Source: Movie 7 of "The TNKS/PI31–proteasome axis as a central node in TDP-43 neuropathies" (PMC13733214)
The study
The authors use live imaging of cultured mouse neurons to examine how 20S proteasomes move along axons, and test what disease-linked TDP-43 and the tankyrase (TNKS) inhibitor XAV939 do to that movement.

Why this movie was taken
It is one of four movies of the vehicle-treated (DMSO, no inhibitor) transgenic condition, to set beside wild-type and XAV939-treated neurons. The culture is from embryonic day 12.5 spinal cord of Prp-TDP-43 A315T mice, which express human TDP-43 with an ALS-linked mutation; it is a primary motor neuron culture, though not every cell in it is a motor neuron. Imaging was at about day 6 in culture. Red is MV151, a fluorescent probe that binds the catalytic subunits of active 20S proteasomes. Single panel, spinning-disc confocal. The printed clock runs from 0:00 to 3:00, read as min:s; 361 frames fit the stated 0.5 s per frame. Scale bar 15 µm.

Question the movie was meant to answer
Do the labelled proteasomes in the axon move, and if so in which direction, how far and how fast?

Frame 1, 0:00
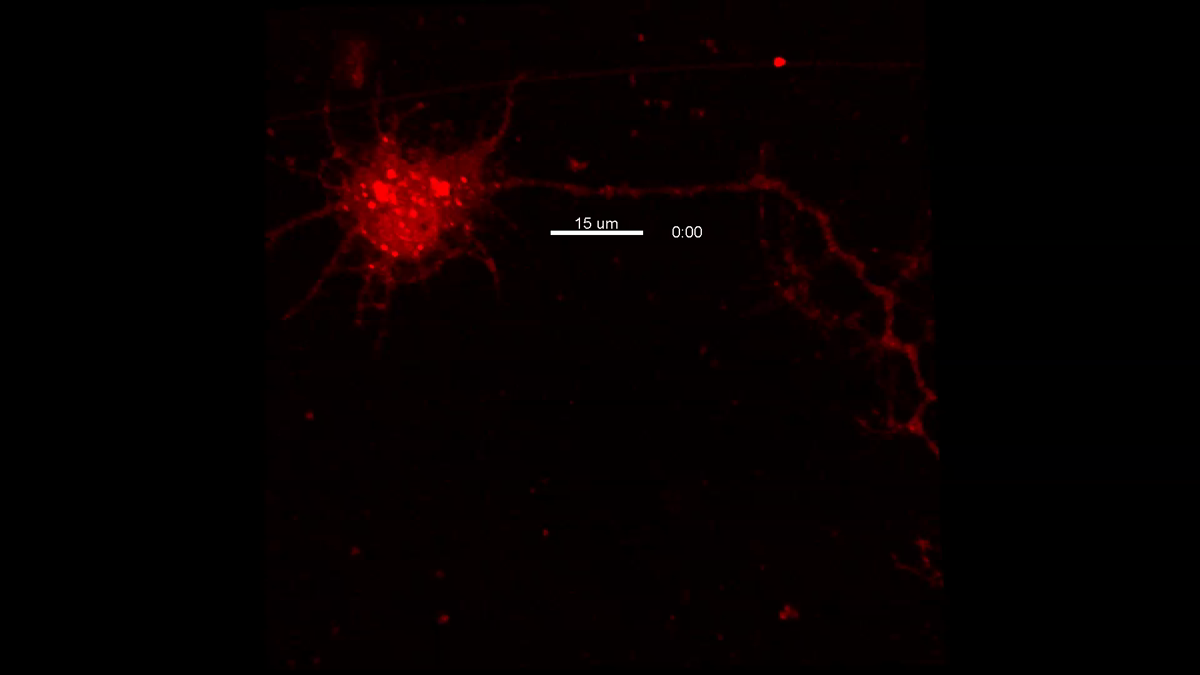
This is a young spinal cord neuron, probably a motor neuron, expressing ALS-linked TDP-43 A315T, with its 20S proteasomes labelled on their catalytic subunits by MV151. Proteasomes degrade unneeded or damaged proteins. Because most are thought to be assembled in or near the soma, a distal axon depends on delivery, by slow drift of soluble particles or by motors. Work in other neurons suggests that kinesin and dynein carry them along microtubules, partly through the adaptor PI31, which tankyrase can regulate. The movie asks whether that traffic runs in this untreated mutant neuron, giving a baseline for XAV939.

At the start, labelled proteasomes are concentrated in the soma, with a diffuse pool, a rounded region that is probably the nucleus, and many bright puncta, including two large clusters. These could be proteasome assemblies, proteasomes on or inside organelles, or trapped probe. Several short processes taper from the soma, while one long neurite, the likely axon, runs about 45 µm before bending and giving off fine side processes. Its signal is dim and nearly continuous, with slight swellings and few discrete particles, so the axon holds proteasomes, but mobile ones may be hard to pick out. A thin neighbouring neurite of uncertain origin carries one very bright body. One frame cannot show movement.

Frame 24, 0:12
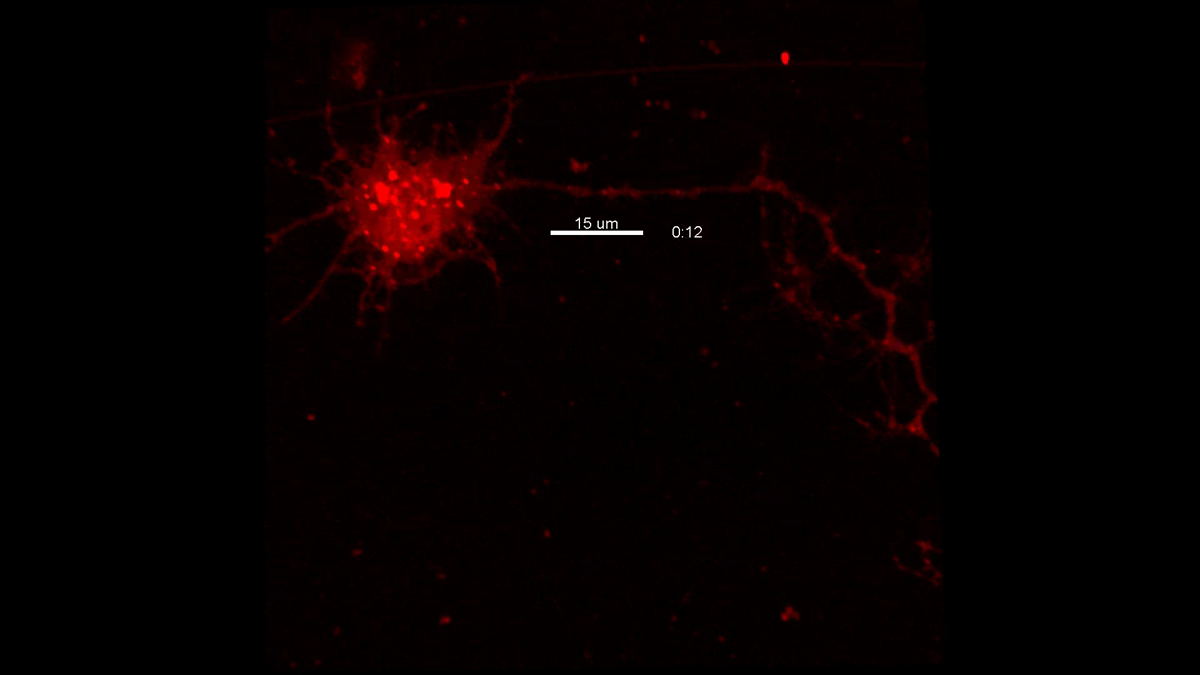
The axon shows no clear proteasome traffic over these 12 s. Its faint swellings keep their places along the shaft and past the bend, once slight drift of the whole field is allowed for. A particle carried steadily by fast motors at about 1 µm/s would have covered some 12 µm, so no bright cargo is making such a run. Slow drift, or movement of dim particles within the continuous pool, could still be hidden.

The large clusters and most puncta in the soma also hold their arrangement, as expected of anchored or bulky structures. A small dark spot in the rounded region, perhaps a nucleolus, from which proteasomes are largely excluded, supports its being the nucleus.

The bright body on the neighbouring neurite shifts about 1 µm between 0:04 and 0:06, then stays put. It moves partly across the neurite and its long axis turns, so it probably pivoted on a tether rather than being hauled along microtubules.

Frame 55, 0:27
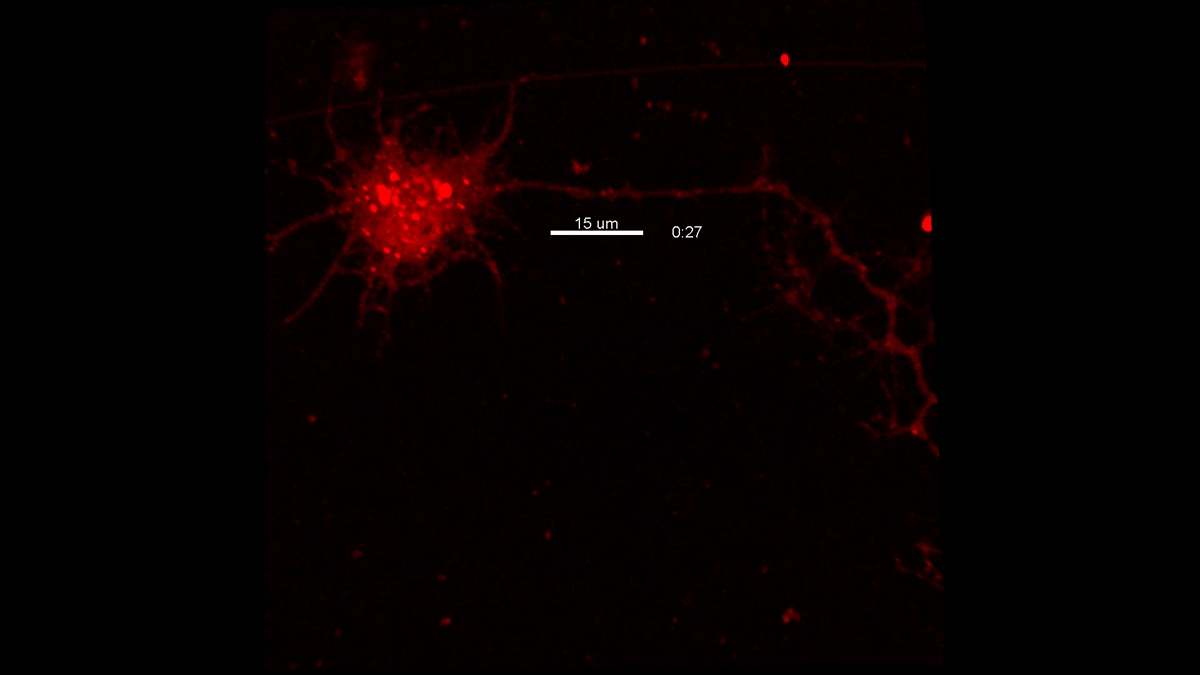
The axon still shows no clear proteasome transport. Its slight swellings hold their places from the soma to beyond the bend, as do the spots in the side processes. Over 15 s, even a spot crawling steadily at 0.1 µm/s would have shifted about 1.5 µm, so the visible spots are probably stationary or paused. The diffuse pool could still be exchanging molecules unseen. In the soma, the large clusters stay put, and the bright body on the neighbouring neurite has not moved again, which fits a tether.

Two separate objects enter from outside this axon. A very bright body flickers at the field edge beside the distal axon from 0:16 and by 0:27 is at least 2 µm across. A more compact one, just over 1 µm, appears at 0:25 in the gap between the shaft and its side processes, then about 3.5 µm away at 0:27, dim and blurred. Neither lies on a clear neurite, and both come and go within a second or so, as particles drifting through focus would. They are probably loose cell fragments or probe-laden debris, though cargo in a neurite too thin to see is possible. They do not count as axonal transport.

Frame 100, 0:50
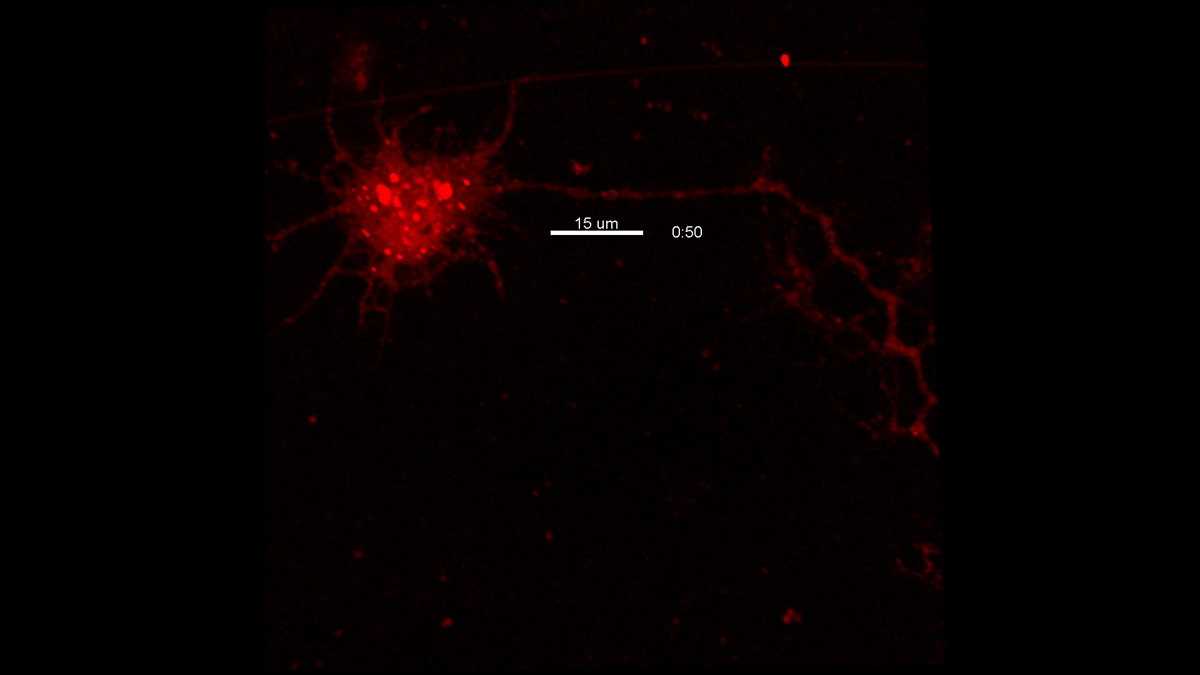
The axon still shows no traceable proteasome run, although its pool is not entirely fixed. Its swellings and the small spots in the side processes keep their places for another 23 s, long enough for even a 0.1 µm/s crawl to shift them over 2 µm, so most are probably anchored or paused. One swelling about 22 µm beyond the bend loses roughly a quarter of its signal around 0:40 without shifting; some proteasomes may have left it, or the bright part may have moved out of focus.

The compact body beside the axon keeps wandering. It shows near the bend-side processes at 0:31 and 0:34, then between 0:36 and 0:38 crosses about 5 µm of open gap to the edge of the shaft, at over 2 µm/s. A similar body shows on the far side of the gap at 0:42. Motors reach such speeds, but no neurite spans the gap, so a floating fragment drifting past the axon fits better than cargo.

The larger body at the field edge shifts about 4.5 µm and leaves by 0:32, then glimmers there again from 0:45, supporting loose debris.

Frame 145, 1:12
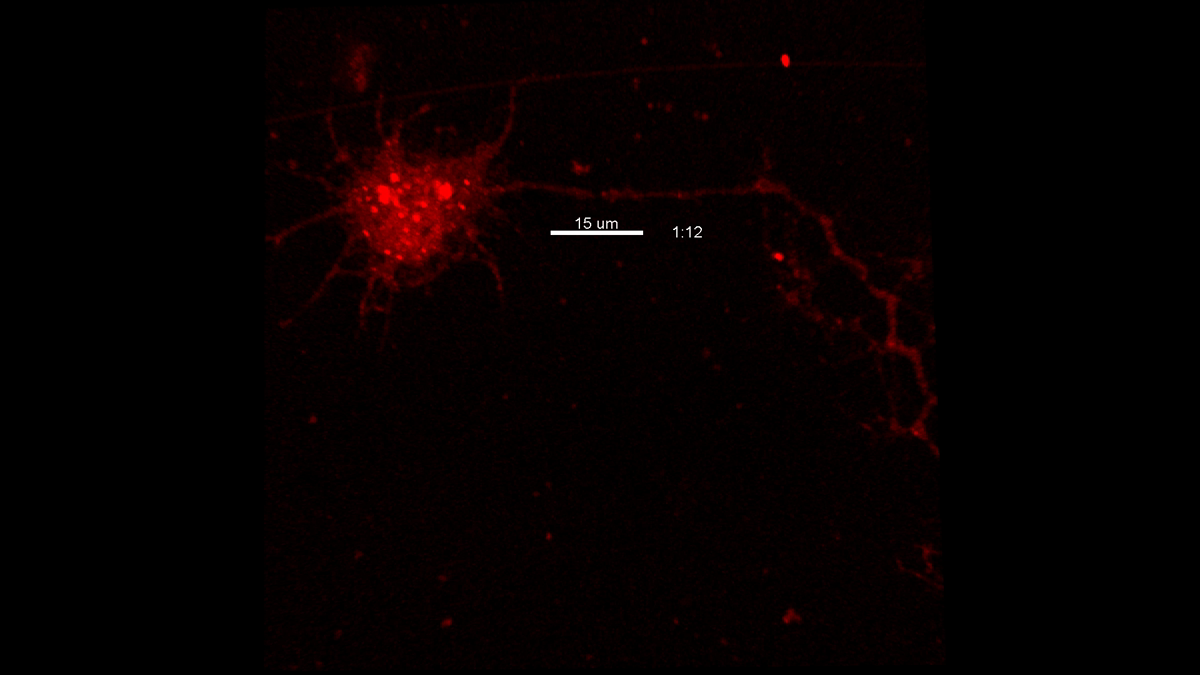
One dim proteasome-rich spot inside the axon may be starting to move. It lies about 19 µm beyond the bend, roughly a fifth brighter than the shaft around it, and holds still from 0:50 until about 1:07, then slips 0.5 to 1 µm toward the soma by 1:12. That is slow for motor transport and little more than its own width, so a small shape change in the shaft could still explain it. The other swellings and the large somatic clusters stay put.

The larger movements are outside the shaft. The compact body drifts about 4 µm through the gap between shaft and side processes at 0:50 to 0:53. It, or one like it, returns at the side processes at 1:04, and between 1:09 and 1:12 zigzags toward the bend, covering 1 to 3 µm each half second and turning sharply. Such steps do not follow one branch and suit a floating particle better than cargo. The larger body hovers near the field edge until 0:56 and shows as a blur further in at 0:59 to 1:04. Both are visible at once at 0:53 and 1:04, so at least two loose objects are present.

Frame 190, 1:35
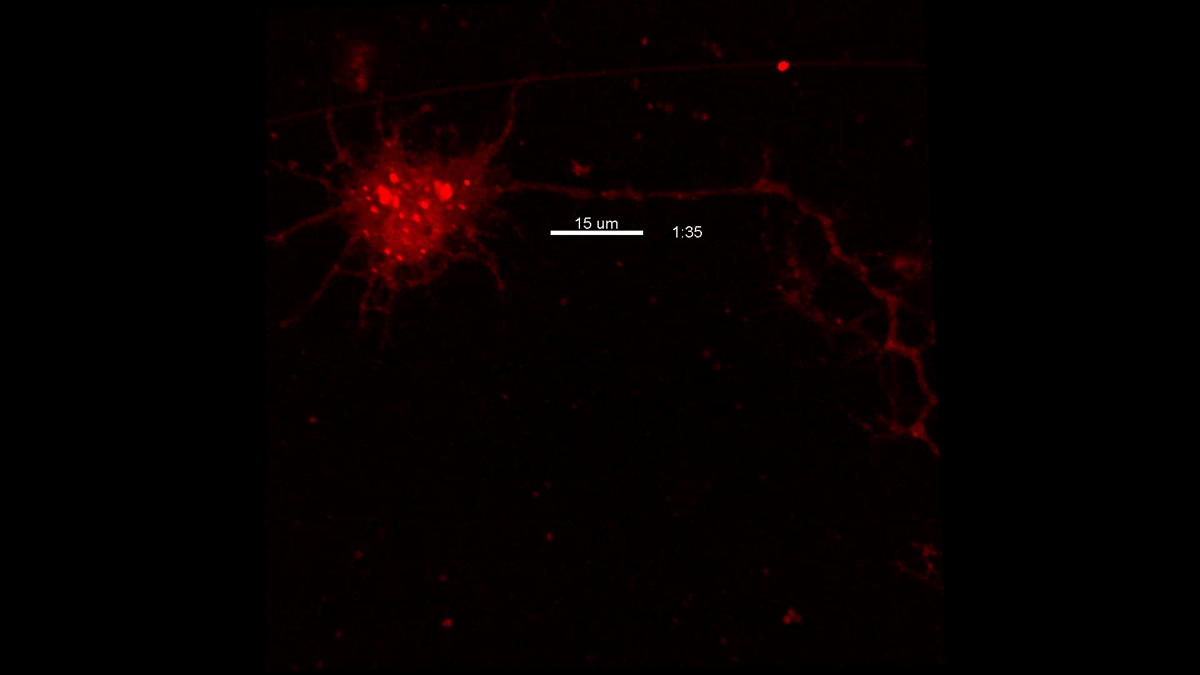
The axon now carries a slow movement toward the soma. The dim proteasome-rich spot that began to slip before 1:12 creeps along the core of the shaft, passes through a brighter swelling at a kink, and by 1:35 lies about 15 µm beyond the bend. It has travelled nearly 4 µm since 1:07, at about 0.12 µm/s, while the swellings on either side stay where they were. Steady progress along the shaft suggests retrograde transport, perhaps dynein working with pauses, or proteasomes riding on a slow organelle. A small bulge of axoplasm moving along the shaft could look the same.

The compact body outside the shaft behaves differently. It zigzags beside the side processes until 1:17 and again at 1:23 to 1:27, reversing within a second, which fits a floating fragment. A larger blurred body drifts into view at 1:32 over the fine branch beside the distal axon.

The body on the neighbouring neurite shifts about 1 µm at 1:27 to 1:28, mostly across the neurite, changing its outline. A second sideways jump strengthens the case for tethered pivoting over axial hauling. The large somatic clusters stay put.

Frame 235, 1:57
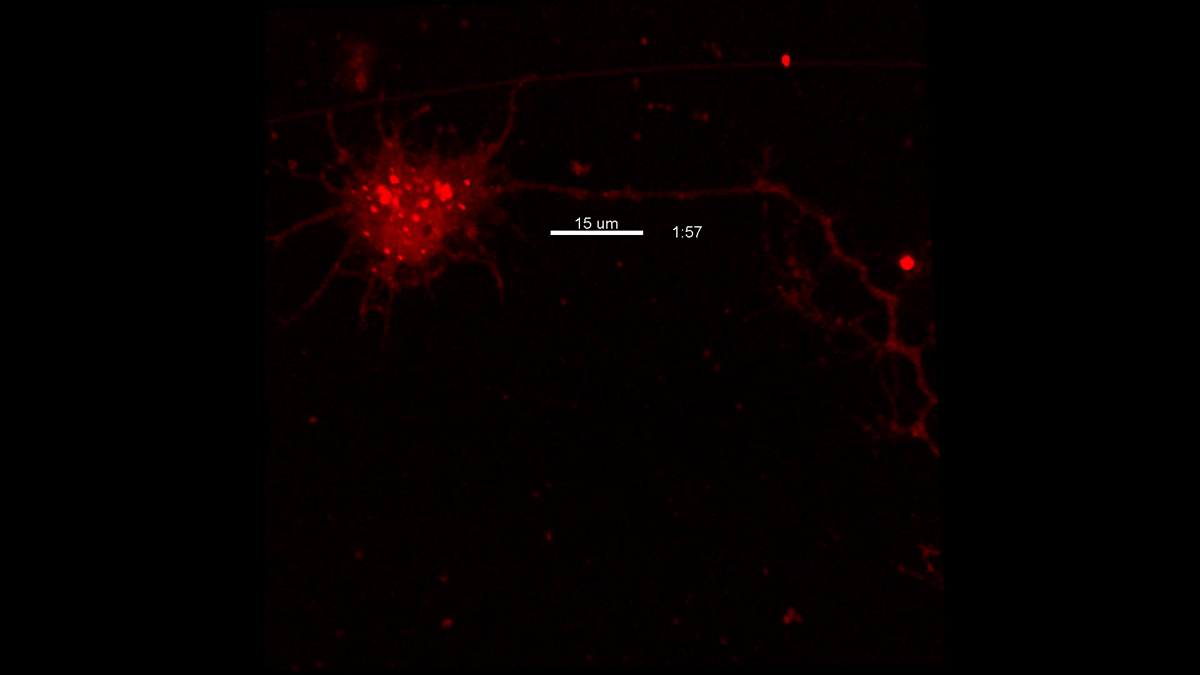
The slow spot in the axon has stopped. It finishes its creep by about 1:38 and then rests some 15 µm beyond the bend for the remaining 20 s, so its run toward the soma was short and ended in a pause. The other swellings, the small bright spot in the side processes and the large somatic clusters hold their places too.

Beside the distal axon, the blurred body present at 1:35 comes into focus by about 1:40 and proves to be over 2 µm across. It lies over a fine branch that can be seen as a dim patch joined to the axon. It jitters about 0.6 µm each half second in all directions, close to what free diffusion predicts for a sphere of that size in water, yet over several seconds it stays within about 1 to 2 µm. Motor-driven cargo would usually make net progress along a track, so a fragment loosely caught near the branch, knocked about by thermal motion, fits better.

The body on the neighbouring neurite jumps about 1 µm at 1:38 to 1:39, back to its earlier position. This return favours pivoting between two rests over hauling.

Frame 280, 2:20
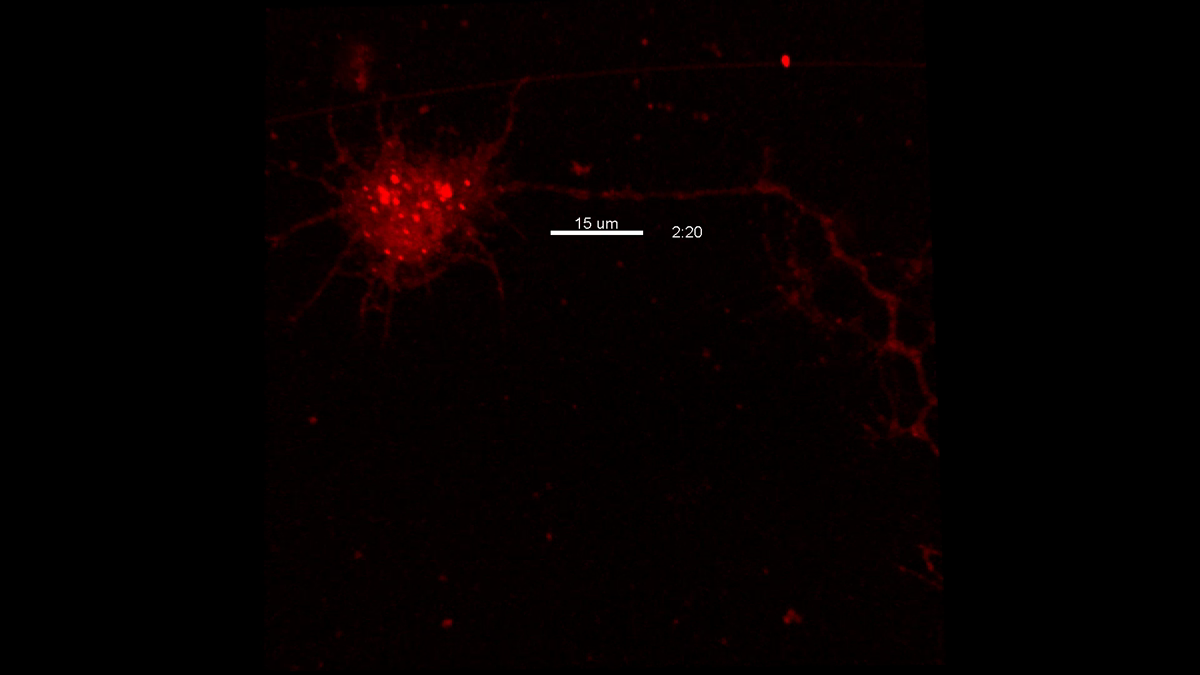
The axon shows no new proteasome transport. The spot that crept toward the soma earlier stays parked about 15 µm beyond the bend, and for another 23 s the swellings hold their places, as does the small bright spot in the side processes. The large somatic clusters and the neighbouring neurite's body also stay put, so the visible proteasomes look anchored or paused again.

The body beside the distal axon blurs at 2:01 and, as a widening soft disc, drifts about 3 µm nearer the shaft by 2:04 before fading. It therefore rose or sank out of focus while moving sideways, as a fragment coming loose would, rather than being carried off along a track. By 2:20 a faint blur lies against the shaft nearer the bend, perhaps the same body coming back toward focus.

With the body gone, the fine branch beneath it is clear again: a ring-like patch of dim signal joined to the axon by thin threads, one bearing a stationary spot. Proteasomes evidently reach these fine side branches, although none can be seen travelling in them.

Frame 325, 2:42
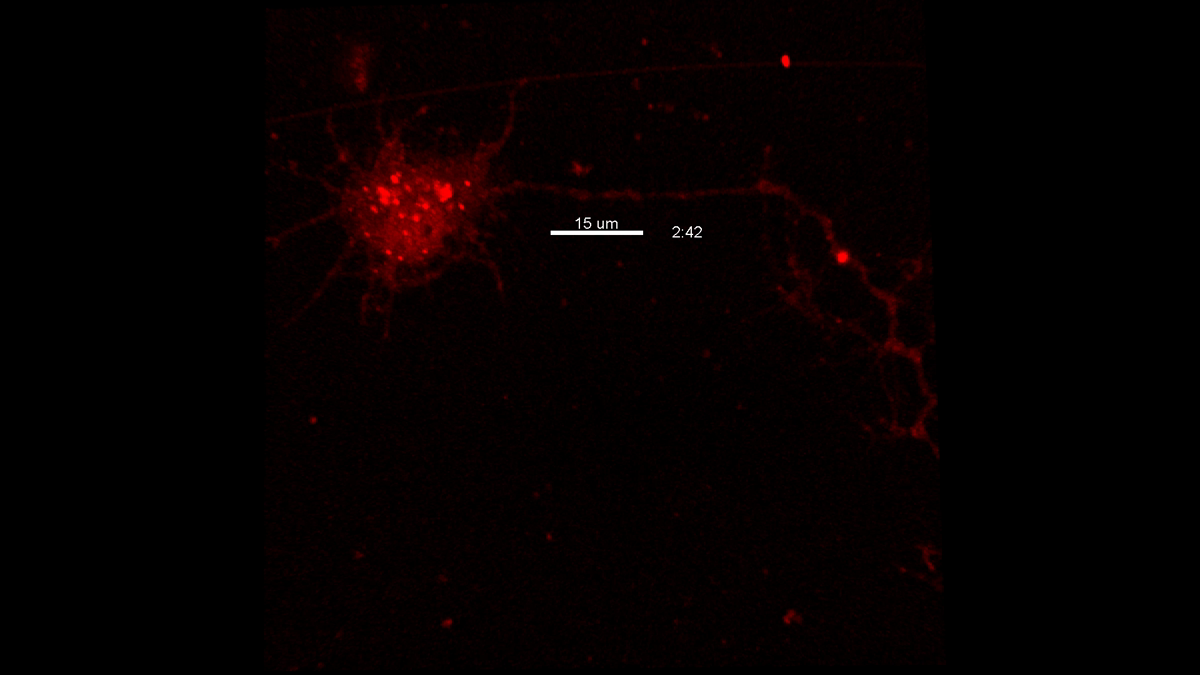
The axon itself shows no new transport, although a bright body, over 2 µm across, now overlies it. It comes into focus against the shaft beyond the bend at 2:20 to 2:24, blurs off to one side, and from 2:30 to 2:42 lies over the shaft about 4 µm farther from the bend. There it is wider than the axon and jitters about 0.6 µm each half second, as much across the shaft as along it. Cargo held inside an axon would be confined to its width and move mainly along it, so this is probably a loose fragment floating just above or below the shaft, trembling with thermal motion. Its brightening and dimming need not mean proteasomes gathering and leaving.

The compact spot off the shaft near the bend, seen at 2:24 to 2:33 and briefly at 2:36, is a second object, because both are visible together at 2:24 and 2:32. It too wanders from side to side and makes no run along the axon.

The axonal swellings, the somatic clusters and the neighbouring neurite's body stay put.

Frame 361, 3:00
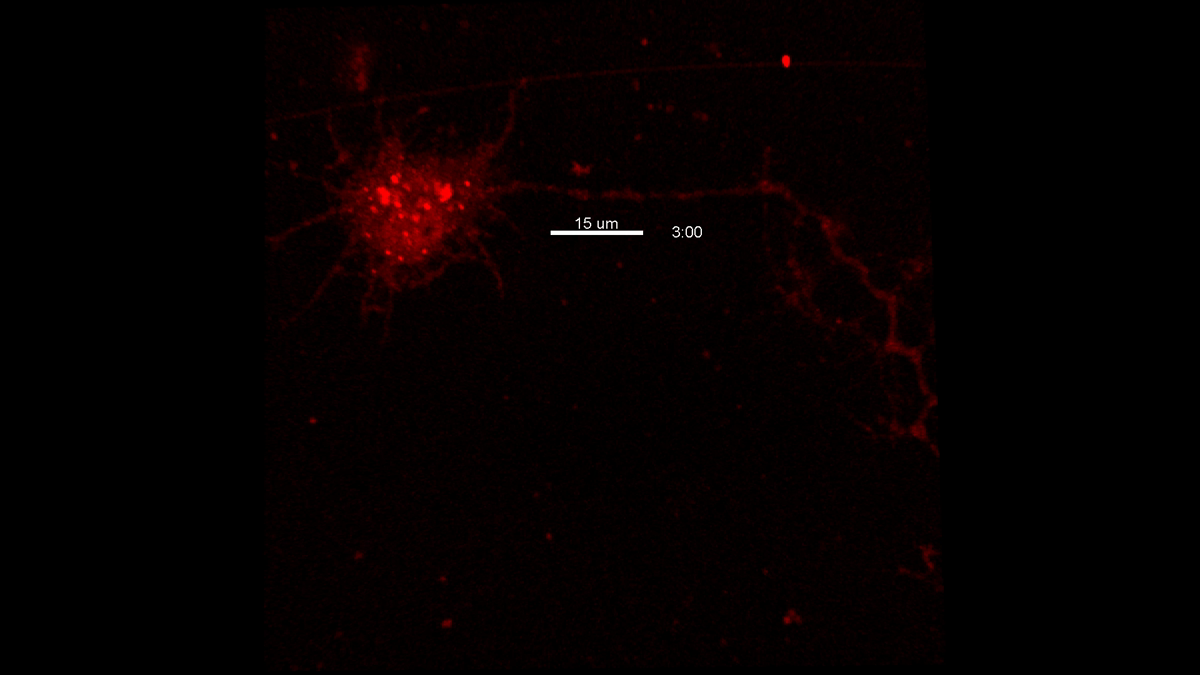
The bright body over the axon wanders off it, which shows that it was never cargo inside. It drifts about 3 µm toward the bend between 2:45 and 2:51, which could be mistaken for retrograde transport, but by 2:53 it lies blurred off one side of the shaft. It sharpens, crosses, and by 2:58 lies bright off the other side, about 5 µm from where it was, before fading to a blur against the shaft at 3:00. A floating fragment passing through focus explains this; a motor track does not. The smaller wandering body shows beside the bend at 2:44 to 2:45 and once more at 2:58.

The axon's own swellings and the somatic clusters hold their places to the end. Over three minutes, this mutant neuron shows one slow creep inside the axon, nearly 4 µm toward the soma between about 1:07 and 1:37, and no fast or long run of labelled proteasomes, though slow exchange or dim cargo in the diffuse pool remains possible. One cell without its wild-type and XAV939 comparisons cannot attribute that to TDP-43.

